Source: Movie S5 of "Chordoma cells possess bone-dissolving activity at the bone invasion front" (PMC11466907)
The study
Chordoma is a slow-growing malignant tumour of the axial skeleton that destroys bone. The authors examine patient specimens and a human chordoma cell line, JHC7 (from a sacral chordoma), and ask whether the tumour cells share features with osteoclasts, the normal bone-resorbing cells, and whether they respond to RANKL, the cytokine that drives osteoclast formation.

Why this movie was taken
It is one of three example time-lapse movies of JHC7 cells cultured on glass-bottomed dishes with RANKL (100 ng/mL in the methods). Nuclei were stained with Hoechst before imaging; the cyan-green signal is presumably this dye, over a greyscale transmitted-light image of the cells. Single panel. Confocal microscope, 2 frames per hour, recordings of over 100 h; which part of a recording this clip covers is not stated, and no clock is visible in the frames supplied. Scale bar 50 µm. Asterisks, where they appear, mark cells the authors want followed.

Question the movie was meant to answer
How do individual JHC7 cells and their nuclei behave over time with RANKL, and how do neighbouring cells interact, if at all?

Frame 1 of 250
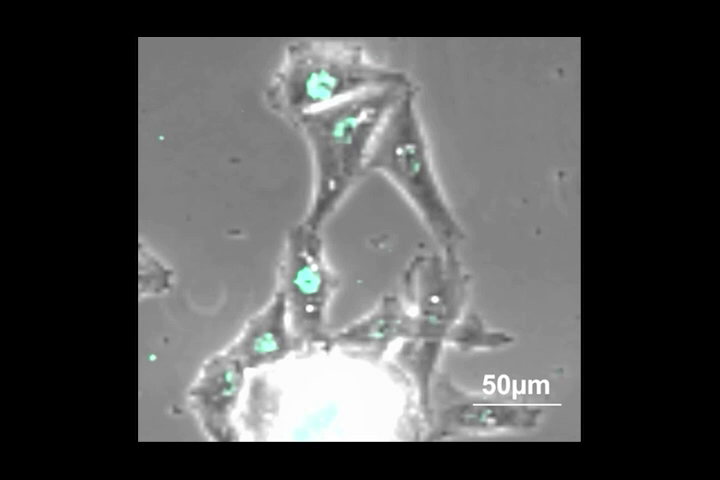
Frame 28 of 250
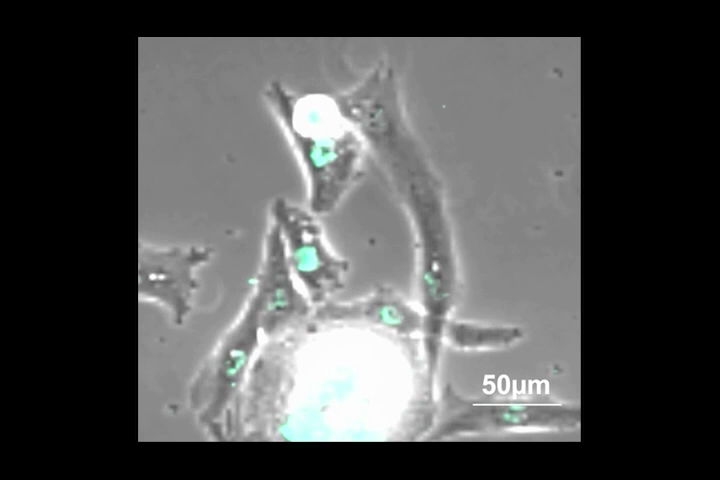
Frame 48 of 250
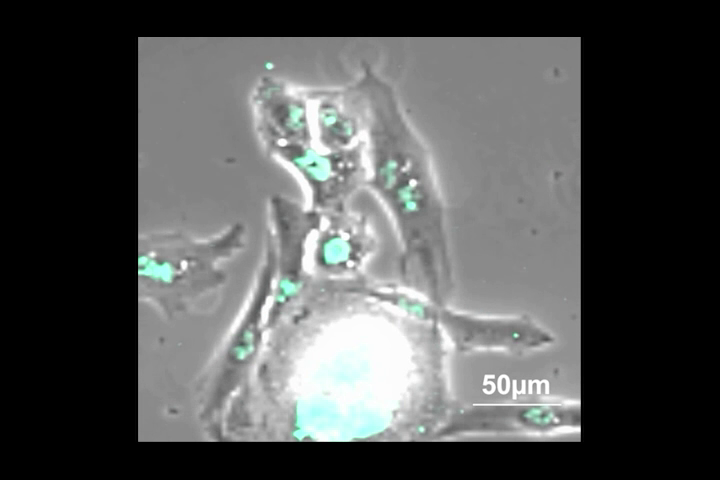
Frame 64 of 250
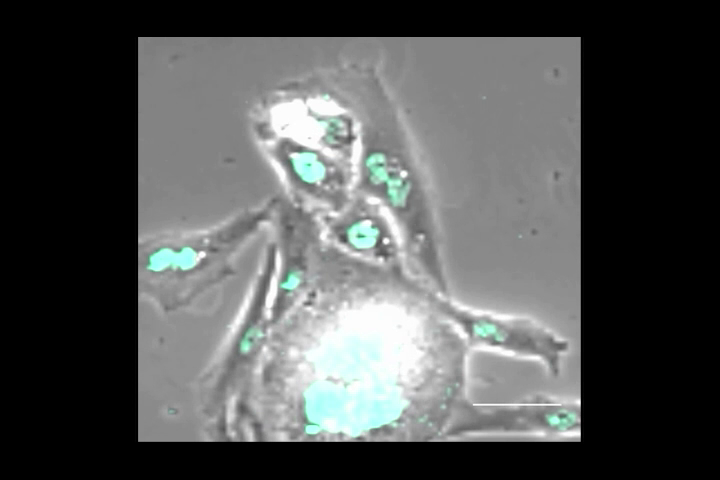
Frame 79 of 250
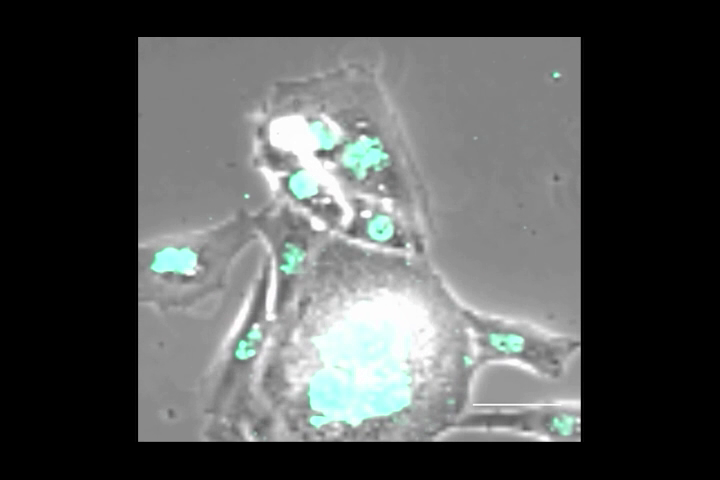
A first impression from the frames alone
Probable fusion of two separate tumour cells after about 5 hours of contact, followed by two-speed nuclear gathering. Seen: two cells with separate nuclei met end to end with a visible step. The step vanished within one imaging interval. The nuclei, nearly 100 µm apart, closed slowly and then covered roughly 35 µm in about an hour. Known: cells of notochordal lineage are not expected to behave like osteoclast precursors, and newly fused myotubes gather nuclei by microtubule motors. Inference: a fusion pore opened late, then shared microtubules captured the nuclei. The lag suggests that an extra licensing step follows contact. Overlap of thin cells is the main alternative.

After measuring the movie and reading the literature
Two touching tumour cells merge, then divide together
In one pair of touching chordoma cells the visible boundary vanished within half an hour, the two nuclei drew together from about 100 to 20 micrometres over the next three hours, and 18 hours after merging the pair rounded up as a single cell and divided in two.

Proof of fusion would need mixing of cytoplasmic dyes or z-stacks, and these files hold neither. Within that limit, this one unmarked pair very probably merged.

The file repeats images: 250 frames hold 113 pictures half an hour apart. The cells already touch in the first picture, so contact before merger is at least six hours, not a measured five. Their tips slide and overlap until f26; in the next picture, f28, the border is gone. Only then do the nuclei converge: 99 µm apart at f30, 62 at f37, 21 at f41, then 16-22 µm for hours. The fast phase closes 41 µm in one hour, shared about equally. Three neighbouring nuclei never moved more than 8.5 µm in an hour. The retracting tail could explain the slow phase, but it had gone by f35, before the fast one.

The later fate is the best evidence. The nuclei stay paired to f106. At f108 one cell rounds up with one chromatin mass and no nucleus left behind, and at f121-126 it splits in two. The lower daughter has one nucleus; the upper seems to at first but is uncertain after f146.

Across the three movies I followed four merged pairs. The border was lost after long contact in all four. Clear nuclear gathering followed in three of four: S5, S3 and the lower S4 pair. The upper S4 pair barely gathered, 24 to 20 µm, and its nuclei later parted to 35 µm. Joint division followed in one of four; the others did not divide in about 15 h (S3) and 39-41 h (S4). It is therefore a possible outcome, not a rule.

The wider inferences are untested. Long contact is also what rare, random fusion gives, and the clips were chosen for fusing, so no licensing step is shown. Microtubule transport is plausible only. RANKL dependence cannot be judged, since no untreated movie is supplied.

Parentage is a further issue. The upper S4 pair, labelled 'fusion' in the movie and Fig. 2C, are daughters of a division 16.5 h earlier. The other three pairs have no recorded origin, so sister re-fusion is open for them too. It is known in Hodgkin lymphoma.

The paper reports fusion and its rise with RANKL (Fig. 2, Fig. S3); I found no nuclear kinetics, fate or lineage in what I read. The nearest known work shows fused tumour cells dividing in other lines (also 26, 37). I call this a new case of a known kind: one chordoma pair that merged and still divided.

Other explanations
1. Overlap of two intact thin cells: about 5%. Plausible at f26 alone, but the opposed nuclear runs and the single rounded cell argue against it.
2. Re-fusion of sisters (or late cytokinesis regression) rather than of unrelated cells: 25-30% for this pair. In S4, 1 of the 2 labelled fusion pairs (upper) are daughters of a division at f24-34 whose boundary is lost 16.5 h later (33 intervals, f31 to f138). The history of the S5, S3 and S4 lower pairs before f1 is missing. Against a midbody bridge here: tips slide and overlap, nuclei 90 µm apart at f1.
3. Passive shortening of the cell: may explain the slow phase (f30-35), when the tail retracts; poor for the fast phase, because the tail had already gone by f35. About 10% as main cause.
4. Display or splicing artefact: under 2%; repeated frames are regular frame-rate conversion.

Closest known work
Nearest: PMC6721694 (opened by keyword): live imaging of MCF-7/MGC-803 pairs that fuse, rarely spontaneously (0.2-0.4%) and more after heat, then divide bipolar or multipolar. Same: tumour cells fuse, then the fused cell divides. Left as new: only that it is seen in one JHC7 chordoma pair with RANKL, with nuclear distances.
PMC11466907 (source, opened): same cells and fusion claim; lacks this event's kinetics and fate.
PMC7084716 (opened, review): binucleate fused cells can pass by mitosis to mononucleate daughters.
PMC10931070 (opened): prostate cancer-stroma hybrids divide; two cell types.
PMC5432067 (opened; cites Rengstl 2013, PMC3870723, not readable): Hodgkin giant cells by re-fusion of tethered sisters; closest to the S4 upper pair.
PMC2669054 (opened): myxofibrosarcoma multinucleation mostly by failed cytokinesis.
PMC6221100 (opened): osteoclast fusion time-lapse; tube-tip contacts 6.7%.
PMC8431460 (opened): review of cancer hybrids.
Searches 18, 24, 33 gave no open paper directly on nuclear gathering after fusion; that comparison is established knowledge.

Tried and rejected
Neck-width measure: failed, granules break the profile. Doubled mitotic size: f108 cell 834 µm2 against 559-631 µm2 for other rounded cells, but the outline is elongated and later frames did not segment; inconclusive. Hoechst DNA content: not used, display saturated. First crop of S3 missed the pair and was redone. Generalising joint division: rejected, 0 of 3 other merged pairs divided. Generalising strong gathering: rejected, S4 upper pair 24 to 20 µm, later 35. Calling both S5 daughters mononucleate: weakened, upper daughter uncertain after f146. Counting 250 frames as time points: rejected.

